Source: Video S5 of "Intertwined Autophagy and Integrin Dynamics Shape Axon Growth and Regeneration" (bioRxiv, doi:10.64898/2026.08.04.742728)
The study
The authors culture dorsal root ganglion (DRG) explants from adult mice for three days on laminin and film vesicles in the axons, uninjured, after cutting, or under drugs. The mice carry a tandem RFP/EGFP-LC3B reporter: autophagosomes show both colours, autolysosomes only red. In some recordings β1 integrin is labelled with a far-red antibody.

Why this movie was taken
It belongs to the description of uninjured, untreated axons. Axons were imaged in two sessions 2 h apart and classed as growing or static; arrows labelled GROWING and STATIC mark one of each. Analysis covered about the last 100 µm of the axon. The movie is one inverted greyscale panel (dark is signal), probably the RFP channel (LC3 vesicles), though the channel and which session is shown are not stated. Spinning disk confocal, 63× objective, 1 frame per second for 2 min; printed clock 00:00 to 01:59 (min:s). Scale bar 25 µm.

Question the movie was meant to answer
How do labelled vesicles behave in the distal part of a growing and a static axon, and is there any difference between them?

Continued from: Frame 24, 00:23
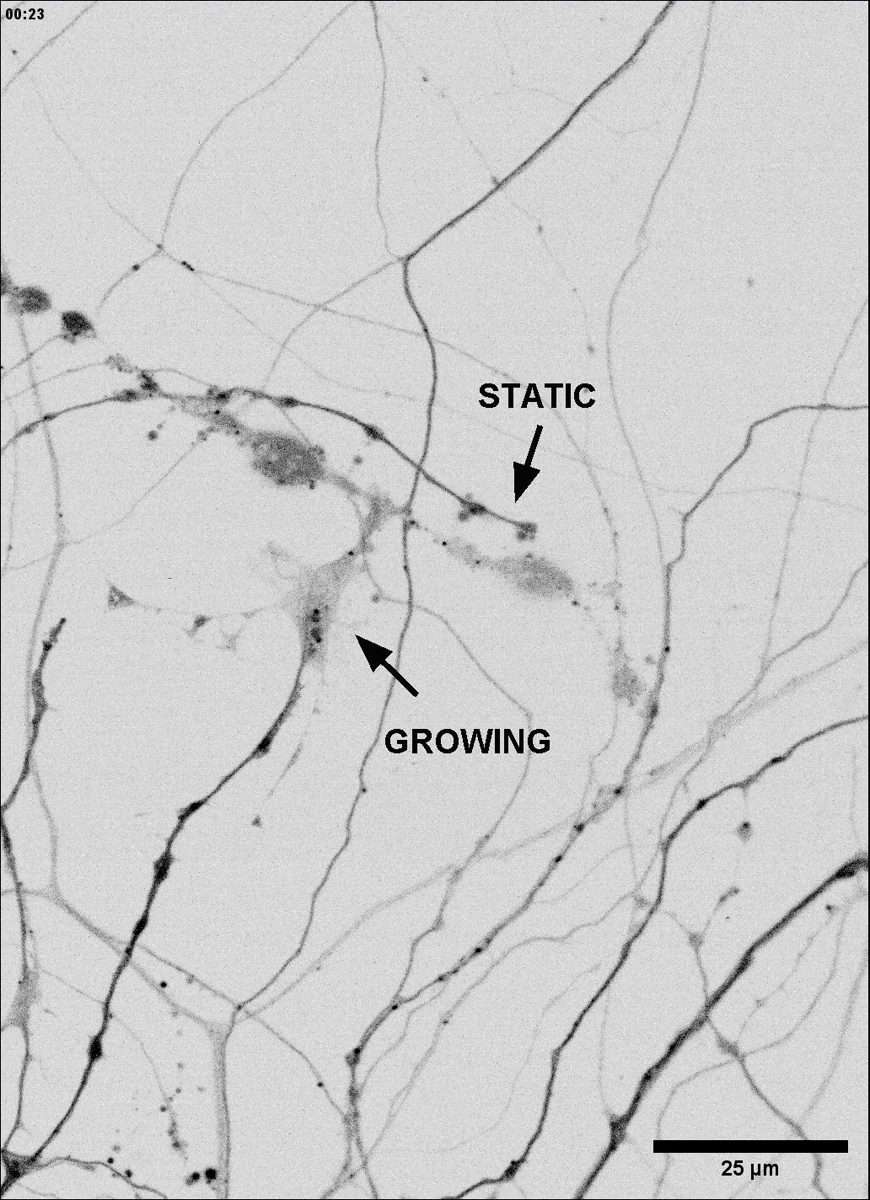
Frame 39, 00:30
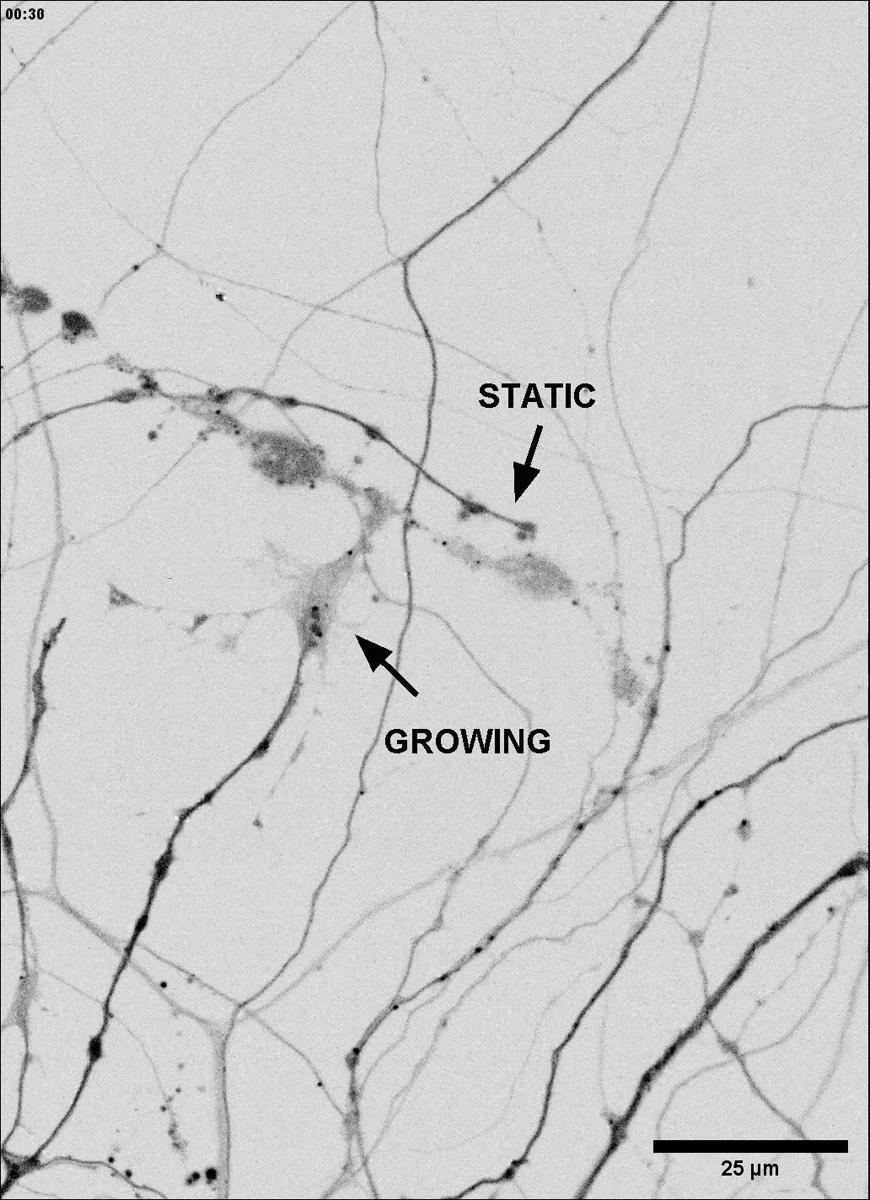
The growing axon moves dense LC3-positive cargo along its shaft, toward the tip. At the bend about 30 µm behind the neck, the dense core travels roughly 2.5 µm tipward, near 0.16 µm per second, and leaves a paler swelling at its former place. Cargo leaving a swelling explains this better than a swelling that changes shape, and kinesin is the likely motor because the direction is known. Farther back, the small retrograde punctum starts again and is lost at a junction with other processes, while the body about 50 µm behind the neck shifts only slightly tipward. The neck spots drift tipward by less than 1 µm. (The last clock digit is ambiguous; this frame is probably 00:38, not 00:30.)

The vesicle pair on the neighbouring neurite creeps for about 6–7 s, makes a short run of nearly 2 µm in 2 s, then continues at about 0.4 µm per second, moving farther from the point where neurites meet. Direction relative to the cell body is unclear, so dynein and kinesin both remain possible.

The static axon's end knot and lumpy cluster stay put. Shaft mobility now differs in this pair, although neither tip visibly exports a vesicle.

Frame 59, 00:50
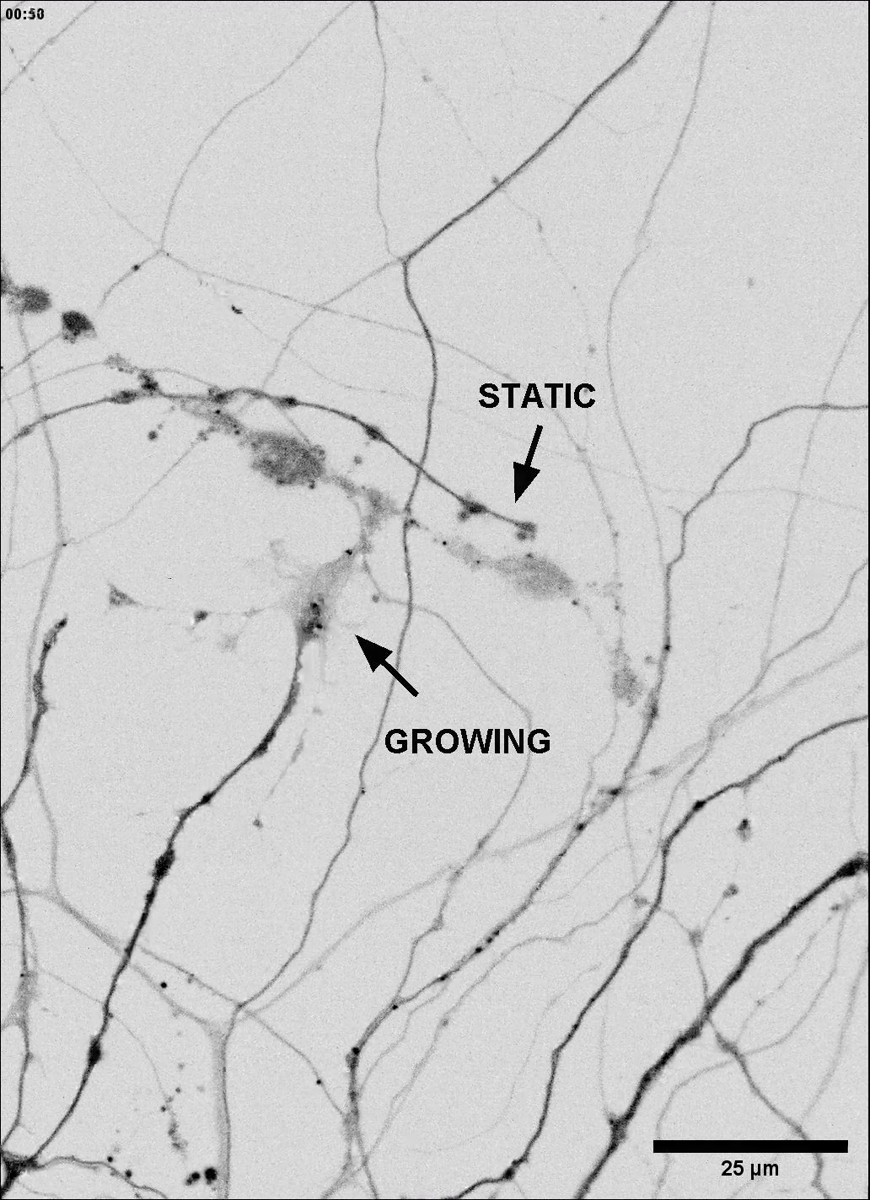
The growing axon carries a second dense LC3-positive body toward its tip. (The clock's last digit is again ambiguous; this is probably about 00:58, making the interval about 20 s.) The body about 50 µm behind the neck moves some 3–4 µm tipward, approaching the large, stationary swelling ahead of it, and strings out so that part of its cargo lags. Separate vesicles pulled at different moments, probably by kinesin, would stretch like this. The bend body has stopped, so its tipward creep was also a bout rather than steady transport. At the neck, the stacked spots lose their neat column as the lower one shifts about 1 µm tipward and sideways.

The neighbouring neurite's pair creeps about 3 µm farther from the point where neurites meet, near 0.15 µm per second, and strings out along the process, as separate vesicles pausing and stepping would.

The static axon's knot, cluster and shaft swellings stay put. The contrast with the growing shaft is clearer, but remains one axon each.

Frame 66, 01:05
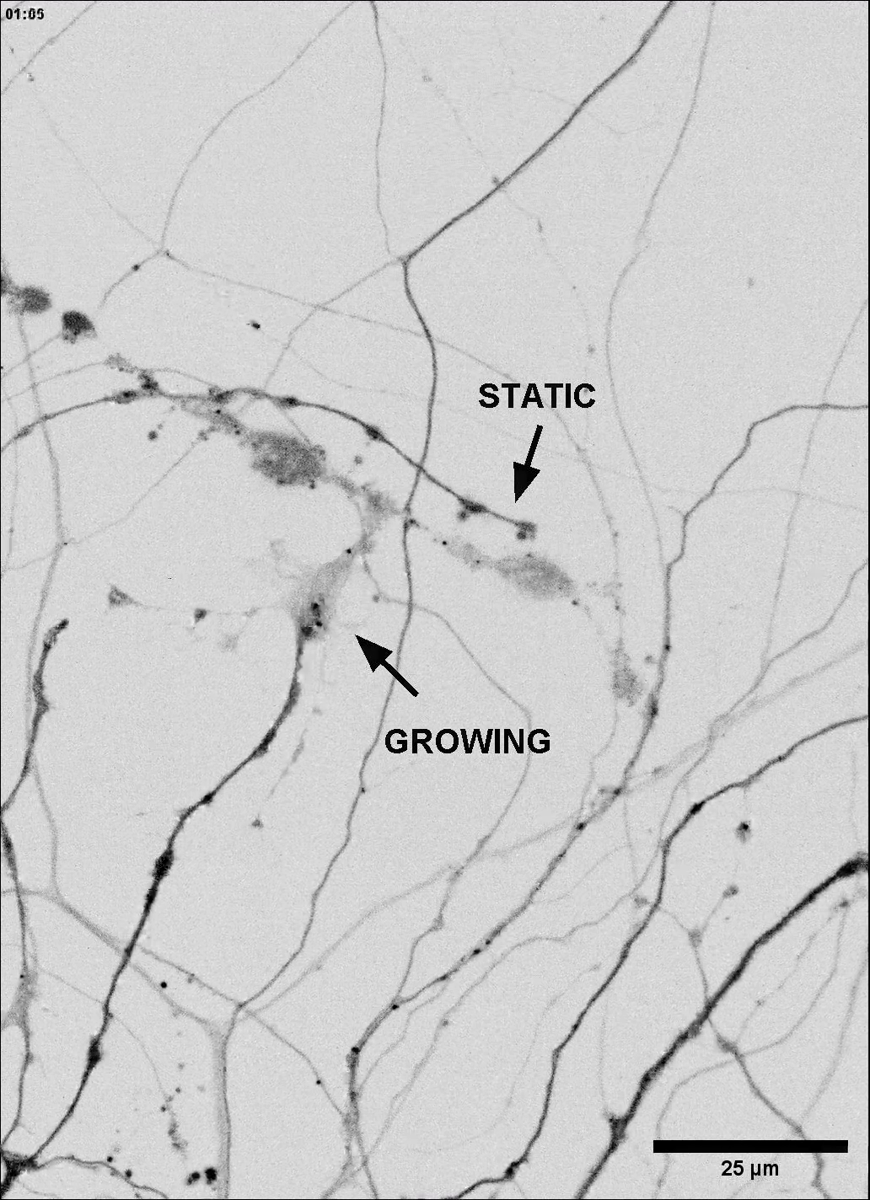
The vesicle pair on the neighbouring neurite resumes motor-driven movement, while cargo in both labelled axons stays local. (The earlier stamp is probably 00:58, so about 7 s have passed.) The pair covers about 3 µm, mostly in the first 5 s at roughly 0.5 µm per second, then slows. It keeps moving away from the point where neurites meet and is more compact at the end. Pausing, running and bunching fit vesicles held back briefly and then pulled along microtubules; where the cell body lies remains unknown, so dynein or kinesin could be responsible.

In the growing axon, the uppermost neck spots hold position and the lower one edges tipward. Beside them, where the cone joins the shaft, a diffuse patch darkens. It may be LC3-rich cytoplasm or unresolved vesicles collecting there, but none enters the shaft as a run. The two dense shaft bodies that had moved tipward pause, so their movement is intermittent.

The static axon's end knot and lumpy cluster are unchanged. Transport out of either tip is still not visible.

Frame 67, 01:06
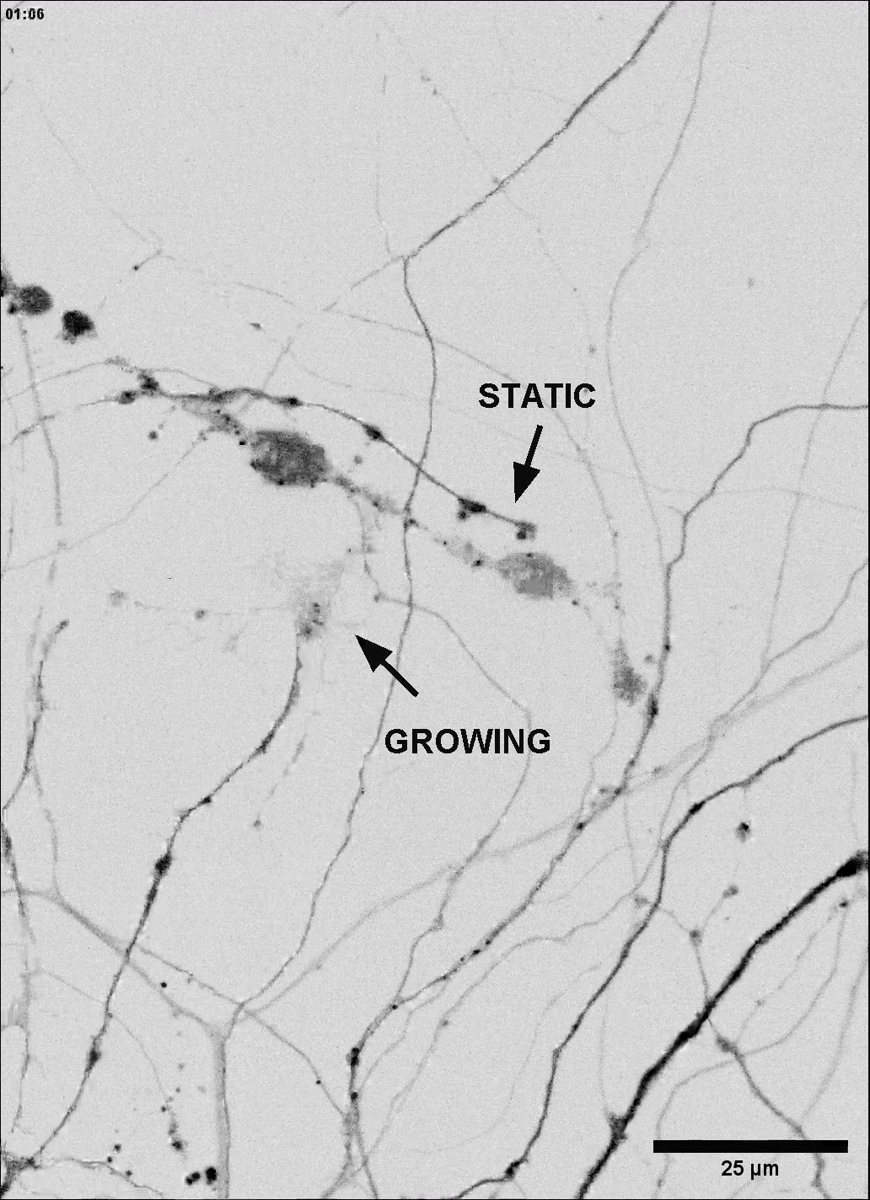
The growing cone has not withdrawn, and its LC3 cargo has not dispersed. A focus shift explains the sudden paling. The cone's sheet, side thread and shaft dim along with unrelated thin neurites nearby, while the presumed glial bodies sharpen, as happened around 00:11. The neck spots keep roughly their former arrangement despite losing contrast, and no vesicle visibly leaves for the shaft. Autophagosome fusion or degradation would be unlikely to dim the spots, cytoplasm and neighbouring neurites together.

The static axon's distal shaft, end knot and lumpy cluster stay sharp, though its proximal stretch fades. Its end therefore probably lies slightly higher, perhaps alongside or over the glial processes, while the growing axon hugs the laminin. Contact with different surfaces could influence growth, but this cannot be tested here.

This height difference means that brightness changes in the growing axon's swellings deserve caution. It cannot account for dense bodies that travelled micrometres along the shaft while their neighbours stayed, so the contrast in shaft mobility stands.

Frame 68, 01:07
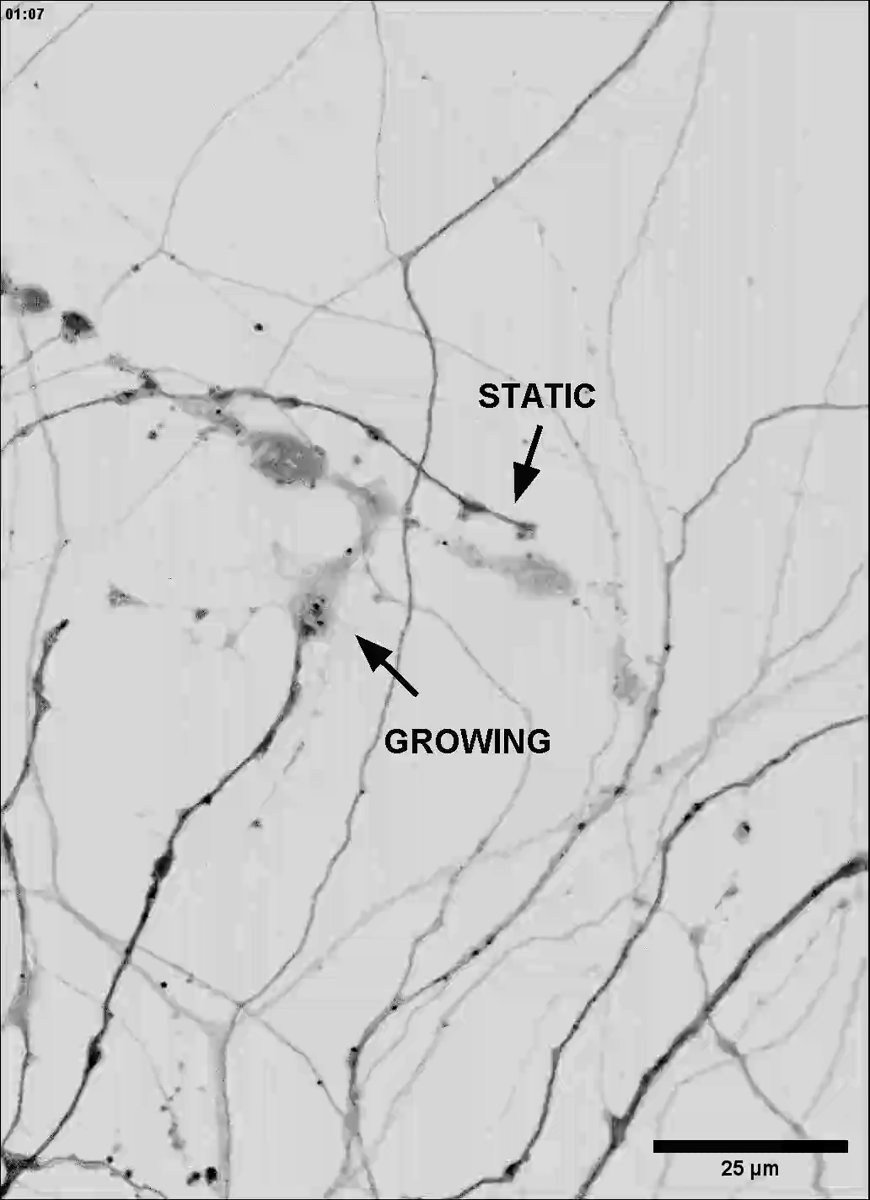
The growing cone was still spread throughout, and its pale sheet, side lobe and sideways thread with triangular expansions return in one second as focus drops back toward the laminin. Rebuilding some 15 µm of lamella that fast is far beyond actin-driven protrusion, typically micrometres per minute. Unrelated thin neurites and the static axon's proximal stretch return too, while the presumed glial bodies soften.

The neck's LC3-dense spots are crisper but remain clustered within roughly 0.5 µm of their places. A punctum near the cone's far edge was already faintly present, so it is not a new arrival. No vesicle visibly enters the shaft.

The static axon's knot and cluster hold position, looking slightly softer, as a somewhat higher end would. However, the growing cone's sheet now appears to reach the glial process, so my earlier suggestion that the two tips rest on different surfaces was too simple; overlap and contact cannot be separated here. Faint detail is smoother from this frame on through image compression, so dim vesicles could be missed.

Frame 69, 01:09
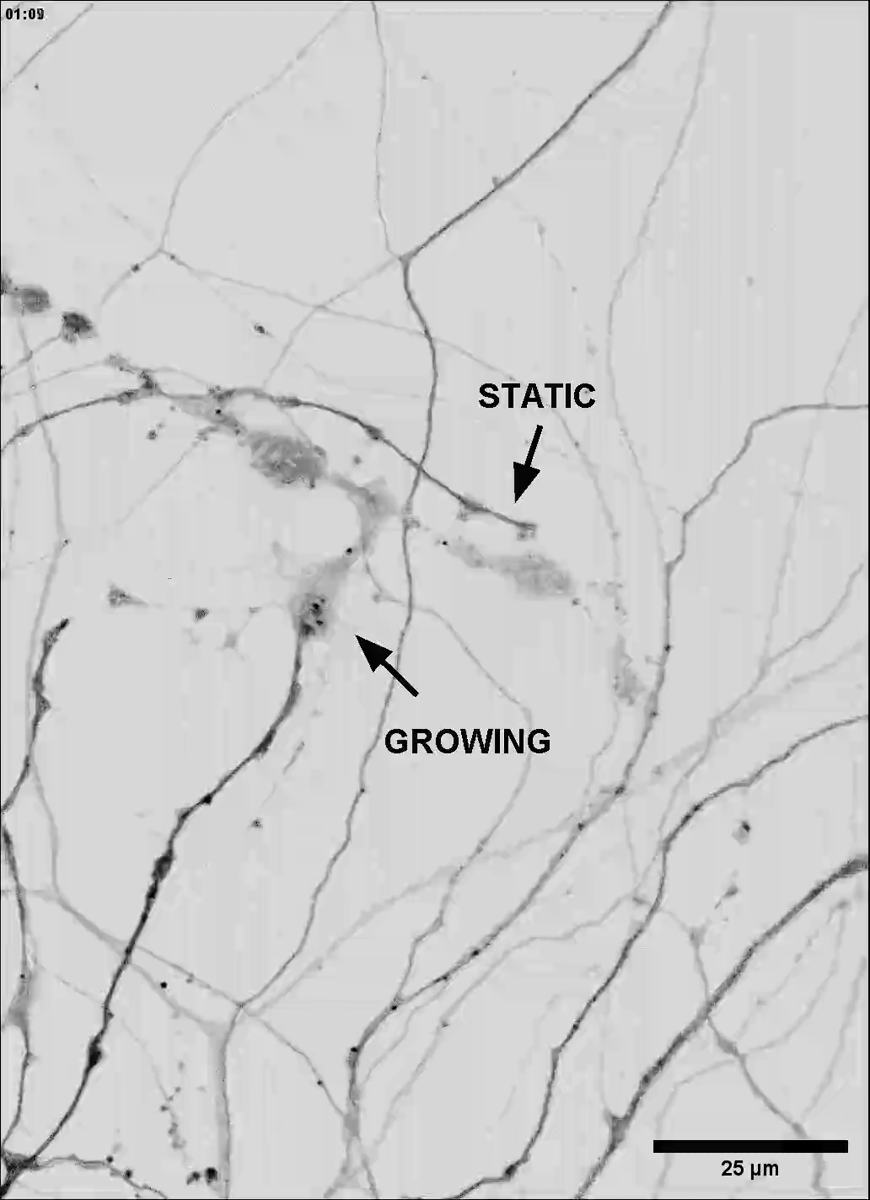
Neither labelled tip visibly exports LC3-positive cargo in this step of about 1 s (the clock's last digit is ambiguous and probably reads 01:08). In the growing axon, the neck spots stay clustered, and the spread sheet and sideways thread remain in place. The static axon's end knot and lumpy cluster look paler but do not move. Dense spots in several other axons soften at the same time, so focus or image contrast is a better explanation than vesicle loss or degradation.

On the neighbouring neurite, the vesicle pair stretches slightly along the process, with its centre moving only a few tenths of a micrometre farther from the point where neurites meet. One vesicle probably stepped slightly ahead of its partner, as before, though so small a change could be partly blur.

In another axon, away from both tips, one of two spots about 2 µm apart is no longer distinct. A short run at about 1 µm per second could merge them, but the shared softening could equally hide one. This second adds nothing to the contrast in shaft mobility.

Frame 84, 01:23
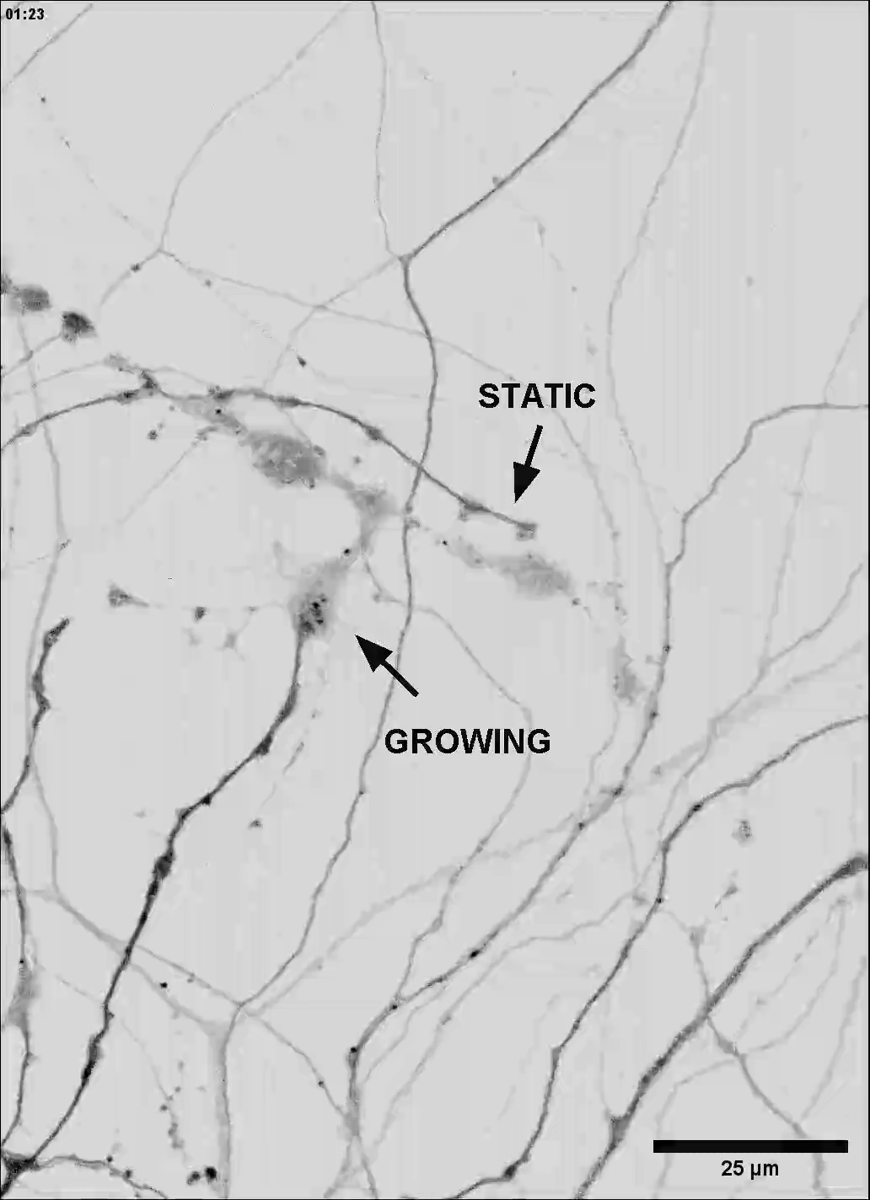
LC3 cargo moves in the growing axon's shaft and in the neighbouring neurite while both tips keep theirs. In the growing axon, the dense core of the most proximal swelling, about 65 µm behind the neck, moves some 2 µm away from the tip and leaves a paler swelling behind. This looks like cargo leaving a swelling in the retrograde direction. Ahead of it, the two parts of the body that moved tipward earlier behave differently: the leading part sits close to the large stationary swelling, while the trailing part drifts about 1 µm back toward the cell body and stops. Such opposed movement fits vesicles with both kinesin and dynein engaged. The neck spots remain clustered and the bend body holds.

On the neighbouring neurite, the vesicle pair advances about 1–1.5 µm in the first 4 s, covers roughly 3–4 µm in the next 3 s (about 1 µm per second), then slows sharply. The vesicles stay together and keep heading away from the point where neurites meet, so one motor type probably dominates for this pair.

The static axon's knot, cluster and swellings stay put, and neither tip visibly exports cargo.

